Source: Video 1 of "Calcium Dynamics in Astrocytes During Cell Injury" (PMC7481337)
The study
The authors use a focused femtosecond laser to destroy single astrocytes in culture (photolysis) and image calcium in the undamaged astrocytes nearby, comparing a cell line and primary mouse astrocytes and two calcium indicators, Fluo4 and Salsa6f.

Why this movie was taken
It is the example for the established astrocyte line Ast1, loaded with the dye Fluo4 (brighter when cytosolic calcium rises). It is a single widefield fluorescence panel taken with a 40x objective. Intensity is pseudocoloured with the "fire" table: blue is dim, orange is bright. The supplement calls these green/red ratio images, but Fluo4 is a single-wavelength dye, so this is probably plain Fluo4 intensity. The laser is fired at one central cell at time 0; the target is not marked in the first and last frames. The printed clock runs from -75 to 570 s over 130 frames, about 5 s apart. Scale bar 10 µm.

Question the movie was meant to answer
Does the calcium signal in the astrocytes of the field change over time, before and after one cell is hit by the laser, and if so in which cells, when and for how long?

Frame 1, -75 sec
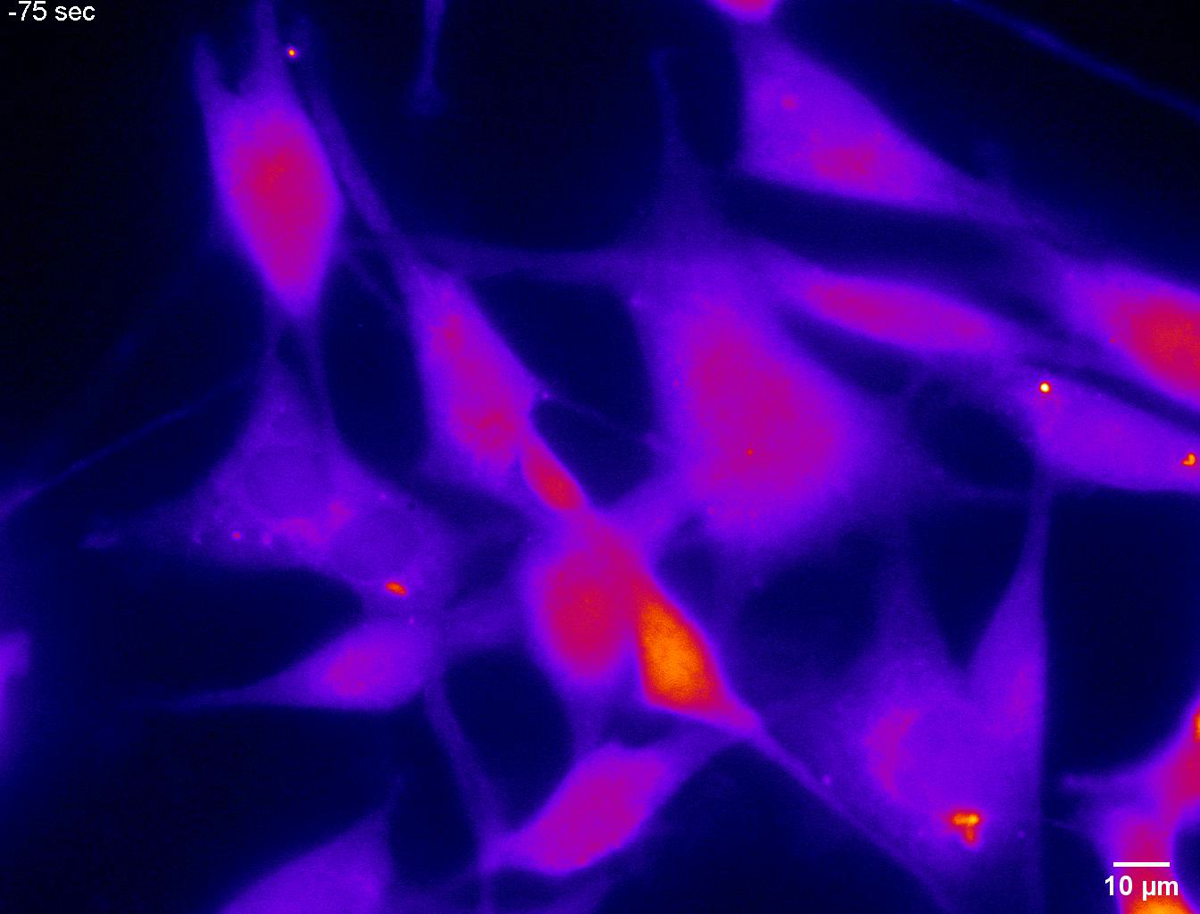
These cultured Ast1 astrocytes form a sparse network, with spindle-shaped and broader, flatter cell bodies whose tapering processes touch or overlap their neighbours. In astrocytes generally, pumps keep resting cytosolic calcium near 100 nM by moving it into the endoplasmic reticulum or out of the cell. A neighbour's injury can break that balance: ATP spilling from a ruptured cell can activate P2Y receptors, generating IP3 that opens calcium channels in the endoplasmic reticulum, while calcium entry can prolong the rise. IP3 or calcium may also pass through gap junctions where cells are coupled. Destroying one central cell will test which survivors respond, how soon and for how long.

Here, 75 s before the laser, the cells are intact and most show low to moderate Fluo4 signal, probably their resting state. A compact cell in the central cluster is much brighter than the broad cell beside it, but Fluo4 intensity also rises with dye loading and cell thickness, so this could mean higher calcium or simply more dye in the light path. The small, intense spots in several cells are probably dye trapped in organelles such as lysosomes, or stuck to debris. One frame cannot reveal spontaneous calcium activity; each cell must be compared with its own baseline.

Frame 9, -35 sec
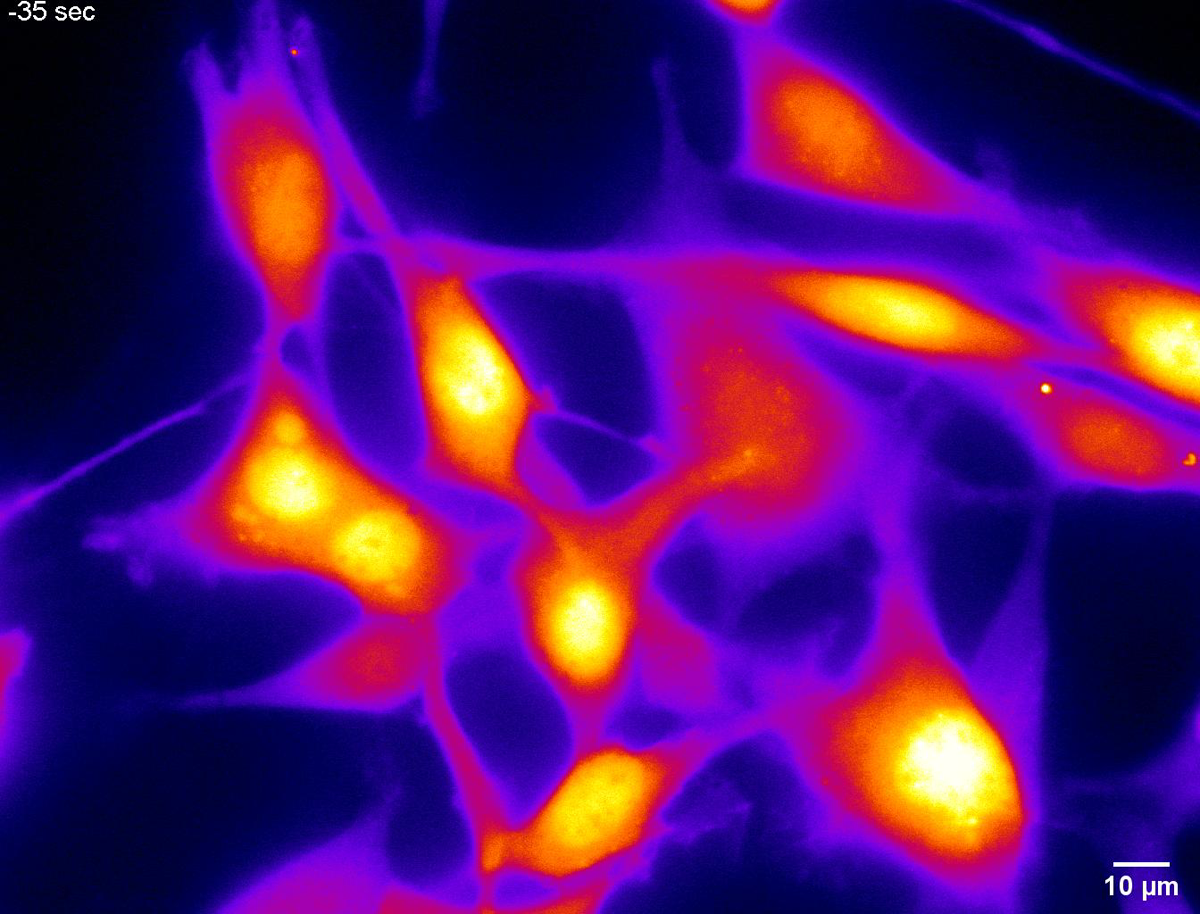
These astrocytes are signalling before any injury: cytosolic calcium rises in one cell after another, so the laser will hit an already active network. The compact central cell peaks by -70 s and has faded by -40 s, so its early brightness was largely a calcium transient rather than just dye load or thickness. The right-hand spindle cell flares at -65 s and is nearly back to baseline by -50 s. The lower cell and left spindle cell follow at -55 to -50 s, then the broad left-hand cell, whose two round regions go from dim to bright within one frame at -45 s. The large lower-right cell, the cell touching the compact one and the spindle cell above it reach their peaks at -35 s.

These rises and recoveries fit IP3-triggered release from the endoplasmic reticulum, followed by pumps clearing calcium. The order is patchy: the broad central cell near the compact one rises only late and modestly. This argues against a simple radial wave; released ATP, selective coupling or a shared stimulus such as illumination or handling could each contribute. Responses after time 0 must exceed this activity to be credited to injury.

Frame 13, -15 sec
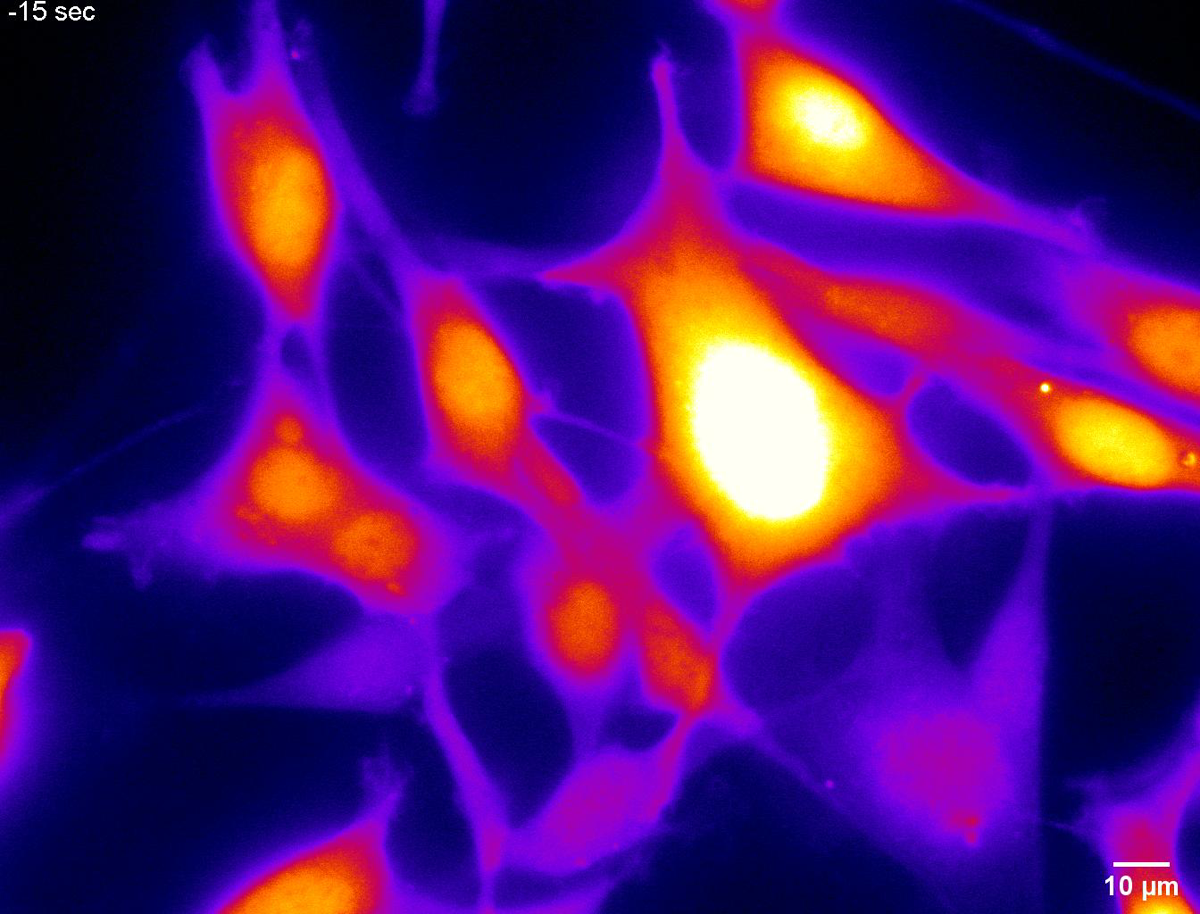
The broad central astrocyte now fires the strongest calcium transient so far, still before any injury. Its signal climbs gently until -30 s, jumps by -25 s and stays intense at -15 s, lighting its processes too. This corrects the earlier note: the "late and modest" rise was only its onset. A slow foot followed by a steep upstroke suggests regenerative release, in which calcium sensitises IP3 receptors to release more. The brightest oval is probably the thick nuclear region and is clipped, so its true peak is hidden.

Other cells keep their own timing. The upper-right cell and the lower small cell at the right peak around -30 to -25 s, the upper-left cell at about -25 s, and the cells cut by the lower and left edges also flare by then. The large lower-right cell falls to a dim level within about 20 s, probably through SERCA and plasma-membrane pumps. The compact cell that opened the recording with a transient at -70 s is now starting a second one, so stores in this cell can support another release after about a minute. At time 0, cells will therefore be in different calcium phases.

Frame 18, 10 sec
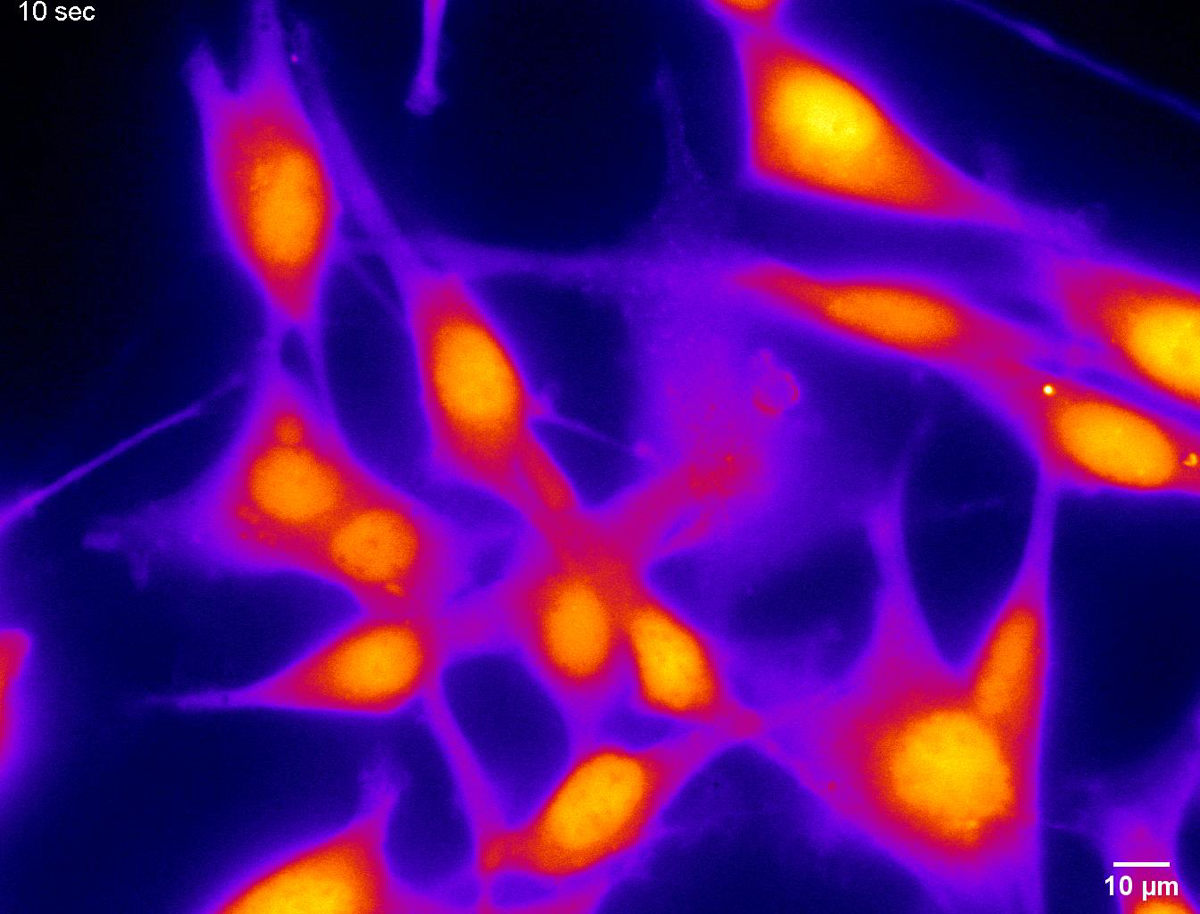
The laser has destroyed the broad central astrocyte, and its neighbours answer with a nearly synchronous calcium rise. By 0 s the target has lost at least 40% of its Fluo4 signal, and by 10 s about two thirds, as expected when the membrane ruptures and cytosol escapes. The ring within it is probably a cavitation bubble, which crumples by 5 s.

The response exceeds the earlier patchy activity. The upper-left cell was nearly dim at -5 s and the large lower-right, lower and left spindle cells were quiet, yet all are bright at 0 s, some more than threefold. The compact cell below the target and the narrow cell beside the large lower-right one were already firing by -10 to -5 s, repeating their order of about a minute earlier, so their onsets cannot be credited to injury. Most cells peak at 0 s and are declining by 10 s, probably as pumps clear calcium.

Cells up to about 125 µm away light up within one frame interval, but the cell cut by the left edge, about 150 µm away, peaks only at 5 s. A signal that crosses 125 µm within 5 s travels at 25 µm/s or more, faster than the 9 µm/s of ATP-borne waves in mechanically stimulated astrocyte cultures and at or above the 23 µm/s of their gap-junction phase (PMC5640625). A mechanical shock could therefore have helped, though it would not by itself explain a late distant cell. Spilled ATP remains possible, and 5 s sampling hides the spread.

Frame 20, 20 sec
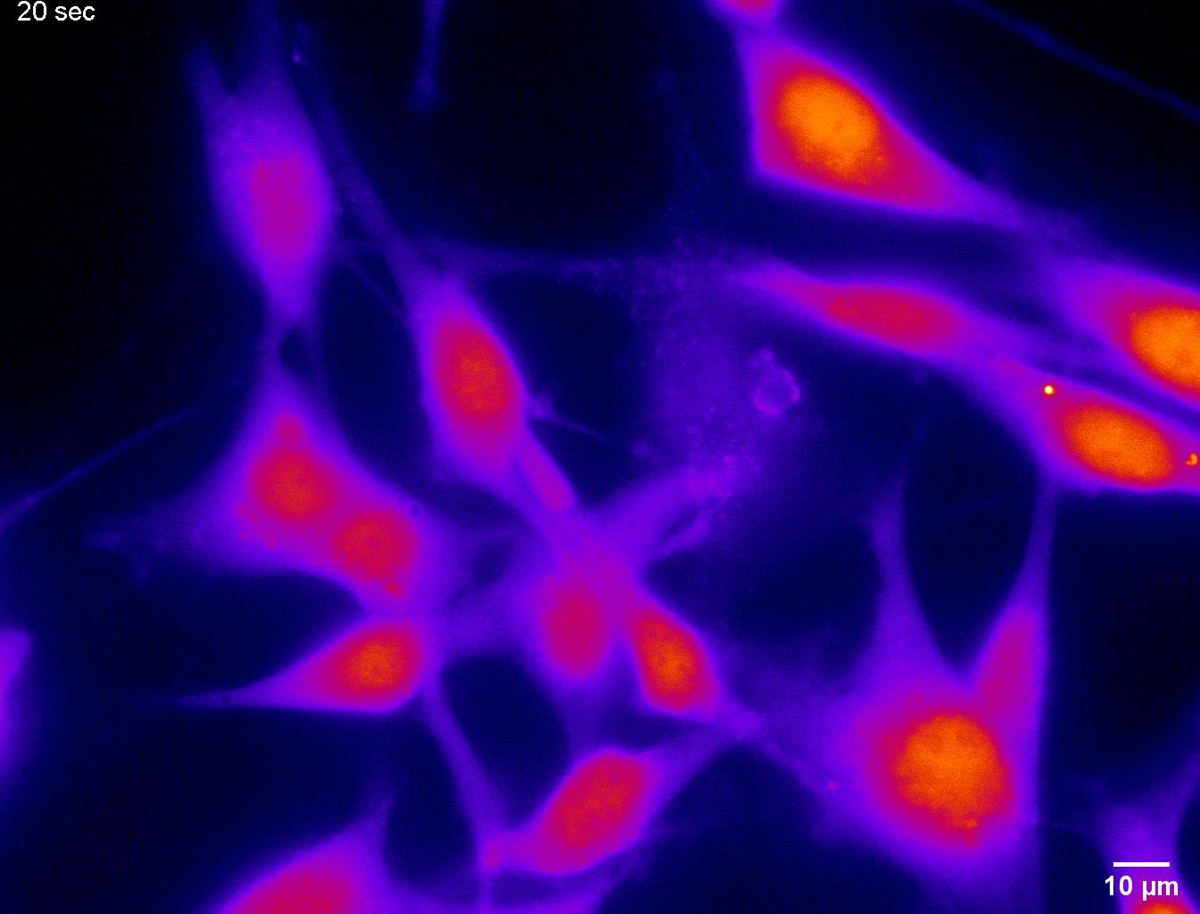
The surviving astrocytes are now clearing the calcium that rose at the laser shot, and no cell shows a second rise. Fluo4 falls steadily in all of them but at different rates, which a focus or illumination change would not produce. SERCA and plasma-membrane pumps probably now outpace a waning release.

The upper-left cell is far dimmer by 20 s, but the upper-right, right-edge and large lower-right cells stay fairly high. Even the two touching cells below the target differ, the left one fading faster, so recovery does not simply track distance from the injury. Pump capacity, receptor number or lingering IP3 could vary, though dye load and near-saturation of Fluo4 could also exaggerate the difference.

The dead cell stays a granular ghost. Its crumpled ring persists, so what remains is more likely dye-holding membrane debris than the cavitation bubble suggested earlier.

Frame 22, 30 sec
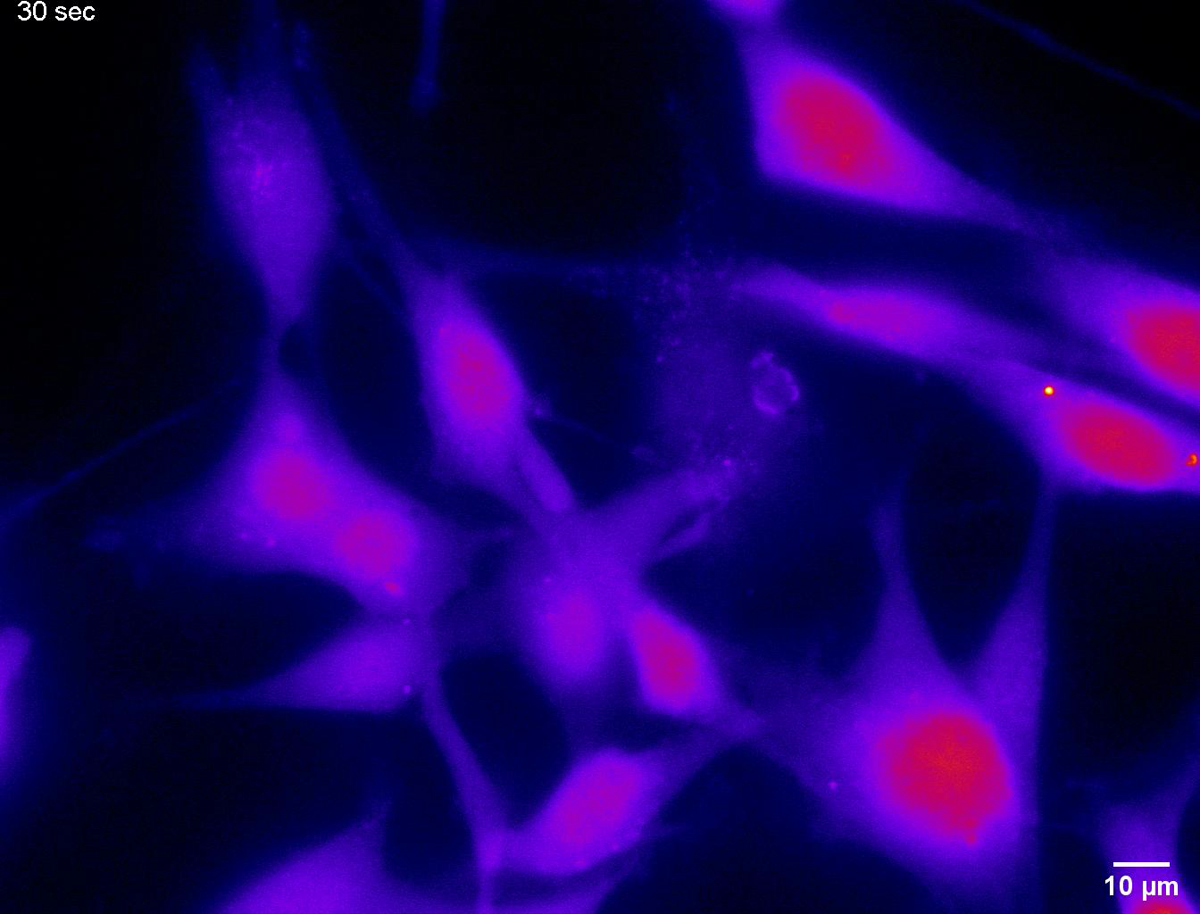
The surviving astrocytes are still lowering their calcium 30 s after the laser, and none shows a second rise. The left spindle cell recovers most sharply: at 20 s it was brighter than the broad cell just above it, but by 30 s it is dimmer, with its nuclear region barely standing out. This reversal is hard to explain by dye load alone, so the two cells probably differ in calcium handling. IP3-driven release may have stopped sooner in the spindle cell, leaving SERCA and plasma-membrane pumps unopposed, or its smaller volume may clear faster.

The narrow cell beside the large lower-right astrocyte also falls quickly, while that large cell and the upper-right and right-edge cells remain the brightest, though dimming. The upper-left cell's diffuse signal is now low enough to reveal fine bright grains, probably organelle-trapped dye rather than local calcium release. So far the injury response looks like a transient lasting tens of seconds, with cell-specific recovery.

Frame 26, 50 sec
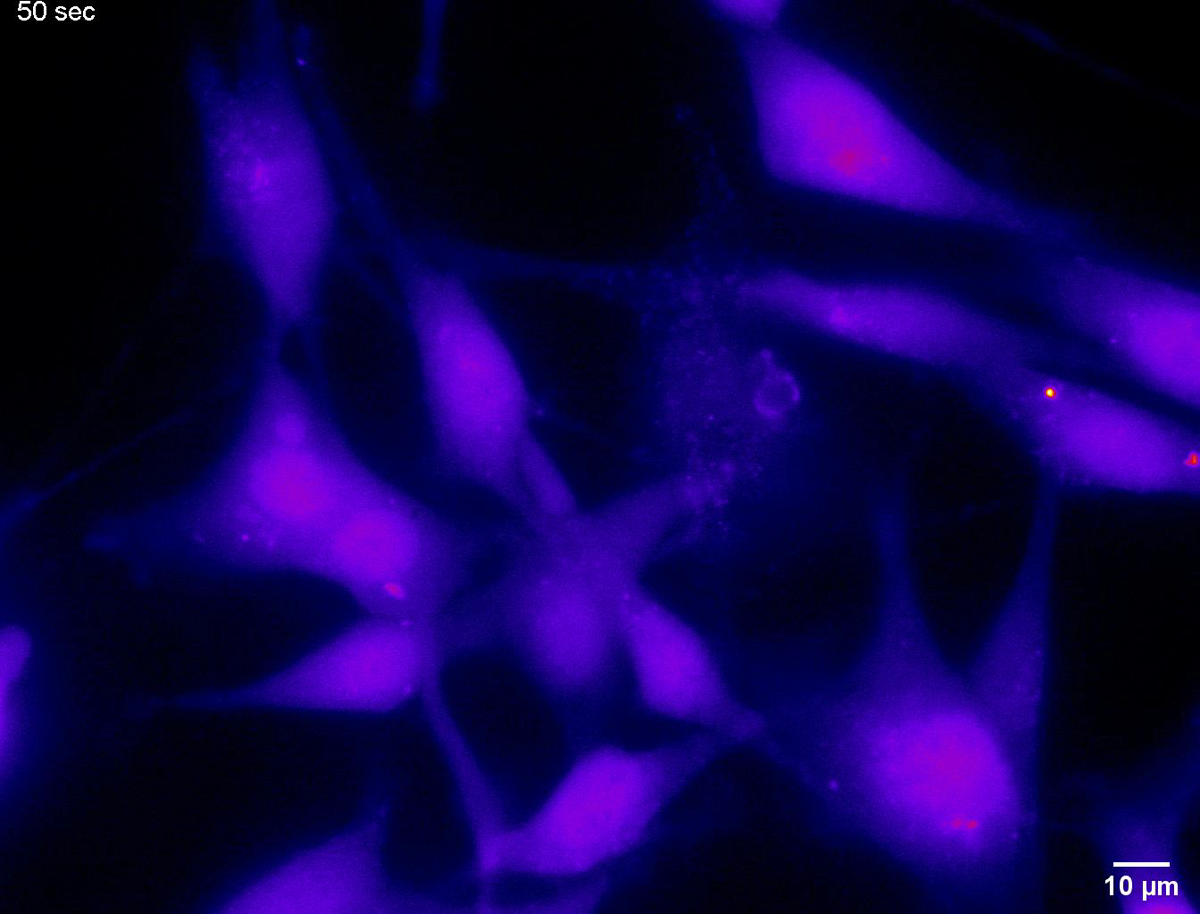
The brightest survivors are completing most of their injury transients, while the left spindle astrocyte starts a second rise. The large lower-right and right-edge cells dim quickly until about 40 s, then more slowly, as expected when SERCA and plasma-membrane pumps bring calcium back toward rest. The cell beside the bright speck falls further than the upper-right cell, although they looked similar at 30 s, so recovery still differs from cell to cell.

The left spindle cell is lowest at 35 s, rises from 40 s and by 50 s is about 50% brighter than at its low, while its neighbours hold or fall, which argues against a field-wide illumination change. This qualifies the earlier suggestion that its release had simply stopped: release may be restarting from refilled stores, driven by lingering ATP or by the spontaneous activity seen before the laser. Its pre-injury flare, about 50 s before the shot, makes the injury an uncertain cause. The target remains a granular ghost, with no sign of recovery.

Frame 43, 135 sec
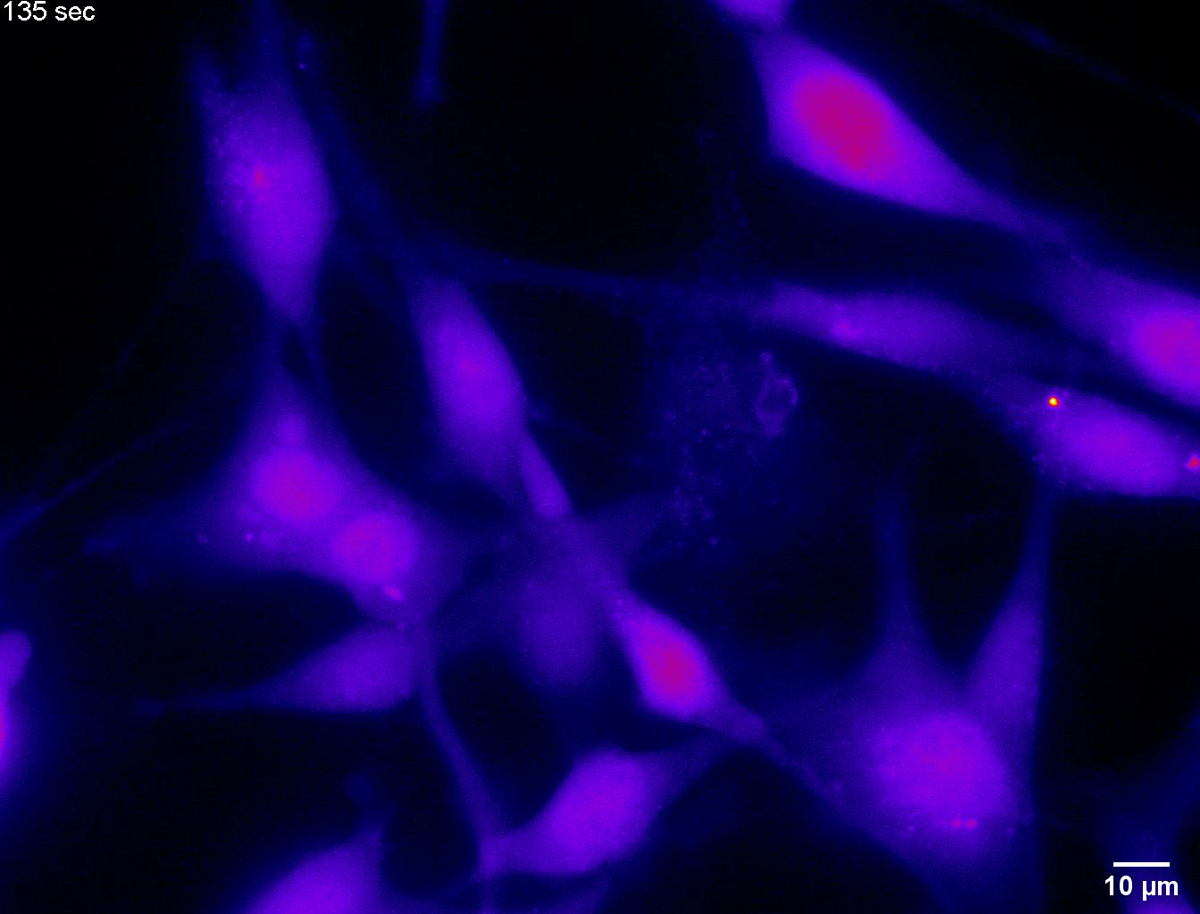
The surviving astrocytes have returned to firing calcium transients one at a time, much as before the laser but smaller. The left spindle cell peaks at 60 s and fires again at 100 to 110 s. The broad left-hand cell peaks near 85 s and subsides by 120 s; its two round, probably nuclear regions rise and fall together, suggesting a binucleate cell or a tightly coupled pair. The large lower-right cell flares at 95 s, is back down by 120 s, then partly recovers. The lower-edge cell doubles to a peak near 120 s.

Beneath these, a slower rise begins in several cells at about 65 to 90 s: the compact cell below the target, the upper-right, right-edge and lower cells and the cell beside the speck climb together by roughly 25 to 45%. The dead cell does not brighten with them, so illumination is not the cause; store refilling by calcium entry is one possible explanation.

The order does not spread outward from the dead cell, so a second injury wave is unlikely. Repeated IP3-triggered release is more plausible, although residual ATP could still influence it. The cell between the target and the compact cell shows no transient: it dims until about 85 s, then holds. It may be silent with low calcium, or have lost some dye. The ghost also loses signal, consistent with dye leakage or bleaching.

